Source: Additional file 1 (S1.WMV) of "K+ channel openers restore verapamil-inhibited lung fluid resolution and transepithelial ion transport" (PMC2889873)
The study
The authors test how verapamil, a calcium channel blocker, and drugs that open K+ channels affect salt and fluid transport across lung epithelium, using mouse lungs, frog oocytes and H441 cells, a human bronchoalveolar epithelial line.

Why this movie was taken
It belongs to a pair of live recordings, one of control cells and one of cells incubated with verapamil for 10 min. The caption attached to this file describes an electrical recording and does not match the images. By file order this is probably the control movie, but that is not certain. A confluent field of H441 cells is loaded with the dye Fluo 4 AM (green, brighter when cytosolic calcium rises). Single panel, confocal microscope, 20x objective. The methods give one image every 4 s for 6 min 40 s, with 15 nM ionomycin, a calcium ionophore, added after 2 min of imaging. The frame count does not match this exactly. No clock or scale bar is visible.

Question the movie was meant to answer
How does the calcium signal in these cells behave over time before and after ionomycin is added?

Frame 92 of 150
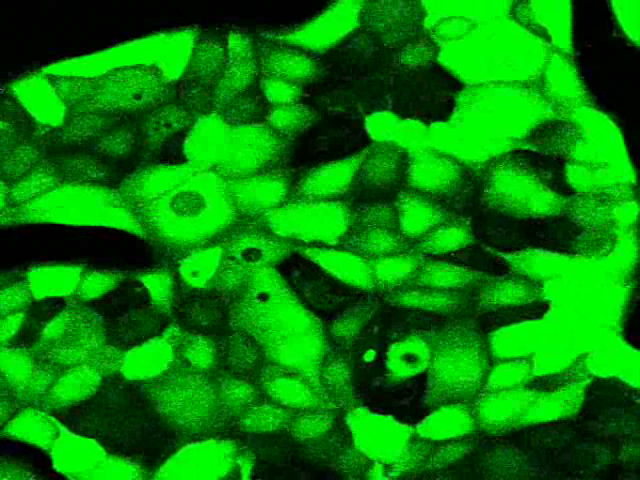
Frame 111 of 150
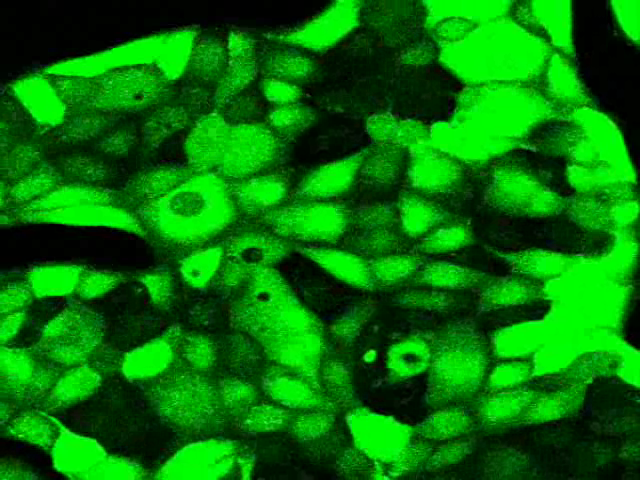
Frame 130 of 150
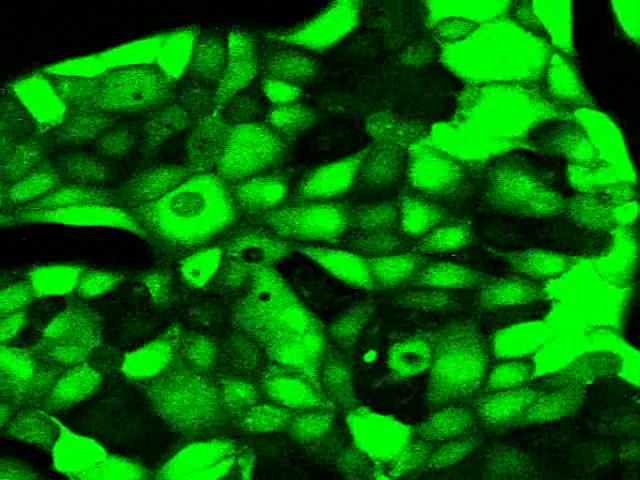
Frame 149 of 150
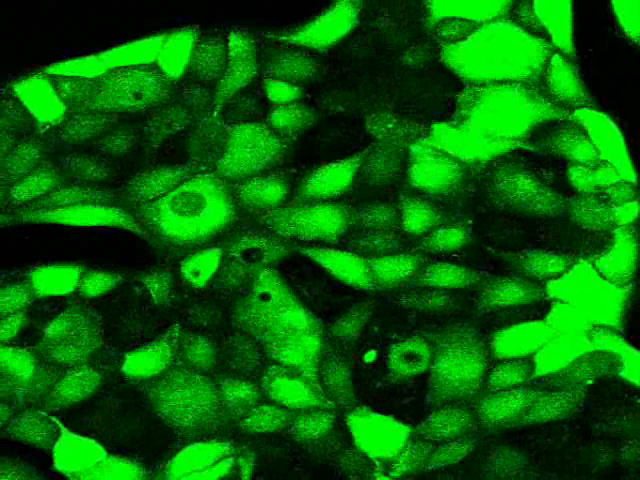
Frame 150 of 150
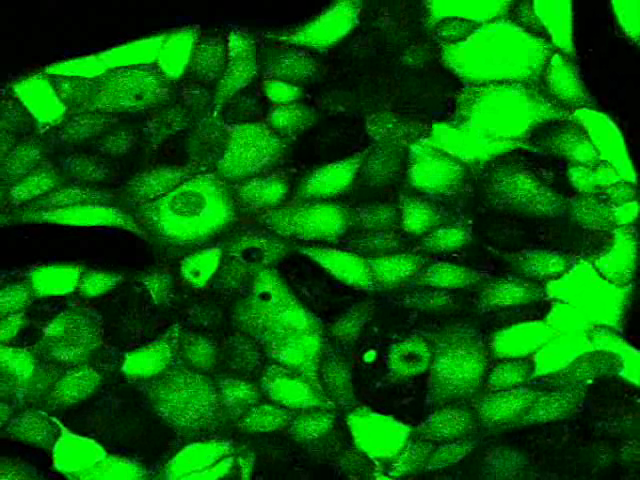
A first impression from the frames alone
Touching cells in the same bath leave the high-calcium state at very different times and speeds. The frames show both cells similarly bright near frame 98. The left one then falls steeply (mainly frames 111 to 127) to near its resting level, while its partner fades only slightly. Ionophore entry should be roughly equal in neighbours, so an ionophore-driven rise would be expected to run down together unless the cells differ in removal. Inference: recovery may be switch-like in each cell, for example calmodulin activation of plasma-membrane pumps or abrupt closing of an entry pathway, with coupling too weak to equalise calcium. Sudden dye leakage from one cell would look the same.

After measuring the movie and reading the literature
Touching lung cells lose calcium signal at different times
In one recording, a lung epithelial cell brightened by a calcium ionophore fell almost back to its resting signal while the cell touching it stayed bright, and 39 of 226 measured patches lost at least three quarters of their rise while 60 kept at least three quarters; the cause is untested.

No test of mechanism can be run on this material: there is one dye, one control movie and no inhibitor or second challenge. What follows separates what is seen from what is guessed.

Ionomycin brightens most of this H441 field within about two images. The timing, field average and shifted supplement order all point to the control movie. The described pair is real. The left cell, clipped near 250 after the rise, crosses its partner near frame 98, falls fastest near frame 120 and levels at 68, against 47 at rest. The partner goes from 75 to 239 and is still at 190. Drift is at most half a pixel.

The pair belongs to a broad spread. Of 226 patches, 39 keep less than a quarter of their rise and 60 keep more than three quarters. Merging fragments leaves 25-30 and 45-55 of 145-192 units. Never-clipped patches spread as widely, so the display does not create the differences.

The switch is not established. Fluo-4 saturates, so steadily falling calcium looks flat and then steep. Among 47 never-clipped, well-recovered patches, that logistic shape fits best in 39, a delayed start in 7 and a plain exponential in 1. Against steady removal, 7 of the 47 and the left cell itself imply implausibly high starting calcium. Clipping hides the part of the left cell's curve that would decide. Sharp falls supply only 13% of the field's decline, so they do not underlie the published average.

Dye loss is not excluded. Although 38 of 39 recovered patches end above rest, light from bright neighbours lifts the floor: weakly rising patches gain a median 8 and up to about 23 units, similar to the left cell's excess of 21. Subtracting 20 leaves 24 of 39 above rest, and one patch ends below rest. A calcium-insensitive dye is required.

Coupling did not equalise this pair, yet neighbours are slightly more alike than chance across the field (p<0.0005), a result that split cells and stray light could produce. The verapamil movie is no control for recovery: at a matched 88 s after the peak, the two movies have similar residuals.

Unequal plateau duration in a uniform epithelium is known from urothelial monolayers (PMC4387530), and pump-driven return to rest under sustained entry is known (PMC11234650). What remains new is a modest example in H441 cells after ionomycin, in one movie, which the source paper plots only as an average.

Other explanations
1. A true switch in each cell (pump activation or entry closure), about 10%. For: L accelerates while unclipped (log-rate about 5 to 30 per 1000 s, 260-340 s); 7 of 47 patches prefer a delayed start; 7 of 47 imply implausibly high calcium. Against: 39 of 47 prefer the logistic, which needs no switch.
2. Dye leakage or partial lysis, about 12%, not excluded. Against: 38 of 39 strongly recovered patches end above rest, L at 1.45 times, on a plateau. Weakening this: stray light from bright neighbours raises the floor. In 81 weakly rising patches the end-minus-rest is 7.8 units (median; 95th percentile 23). After subtracting 10, 20 or 30 units, 30, 24 or 8 of 39 remain above rest; L's excess is only about 21. One patch beside L ends 12.8 units below rest. L's end pattern correlates 0.73 with rest, but spill from P contributes.
3. Focus, drift, bleaching or overlap, about 3%: drift <=0.5 px, flat resting signal, partner stays bright.
4. Coupling: this pair does not equalise. Yet neighbours are more alike than shuffled patches (median difference 0.221 versus 0.268, p<0.0005, 504 pairs). Over-segmentation and stray light could produce this, so weak coupling is neither shown nor excluded.

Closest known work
PMC4387530 (opened in passages) is nearest: confluent human urothelial monolayers give individual calcium responses in distinct groups with short or extended plateaus. Same: uniform epithelium, one stimulus, unequal plateau duration. Different: ATP or wounding, another cell type.
PMC11234650 (opened in passages): pump activity returns bulk calcium to rest despite continuing store-operated entry, and pump activation speed shapes the decline. Different: thapsigargin; the traces seen are mainly averages.
PMC2889873 (source, opened): same movie, average only.
PMC6255812 (abstract opening only): calmodulin relieves pump autoinhibition; a mechanism lead.
Left as new: the same kind of heterogeneity in H441 cells after ionomycin, in one movie. All ten searches found no H441 single-cell recovery paper; this does not prove absence.

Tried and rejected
Published decline as a sum of abrupt single-cell falls: rejected; sharp patches supply 13% of it from 4% of the area, and all strongly recovered patches 27% from 10%.
Verapamil movie as a clean absence: withdrawn.
End-above-rest as strong evidence against leakage: weakened by stray light.
Clipped exponentials for L: worse (rms 8.7-10 versus 3.2).
Dye load or peak as the cause: weak correlations with residual (0.28, 0.25, -0.24).
Spatial order of falling: the patches just below-left of L fall at about 264-268 s, before L; neighbour likeness is significant but confounded.
A resting spike at 76 s in adjacent patches near x 355-402 preceded near-full recovery (residuals 0.08-0.19), but another spiking site kept 0.66-0.88; no link claimed.

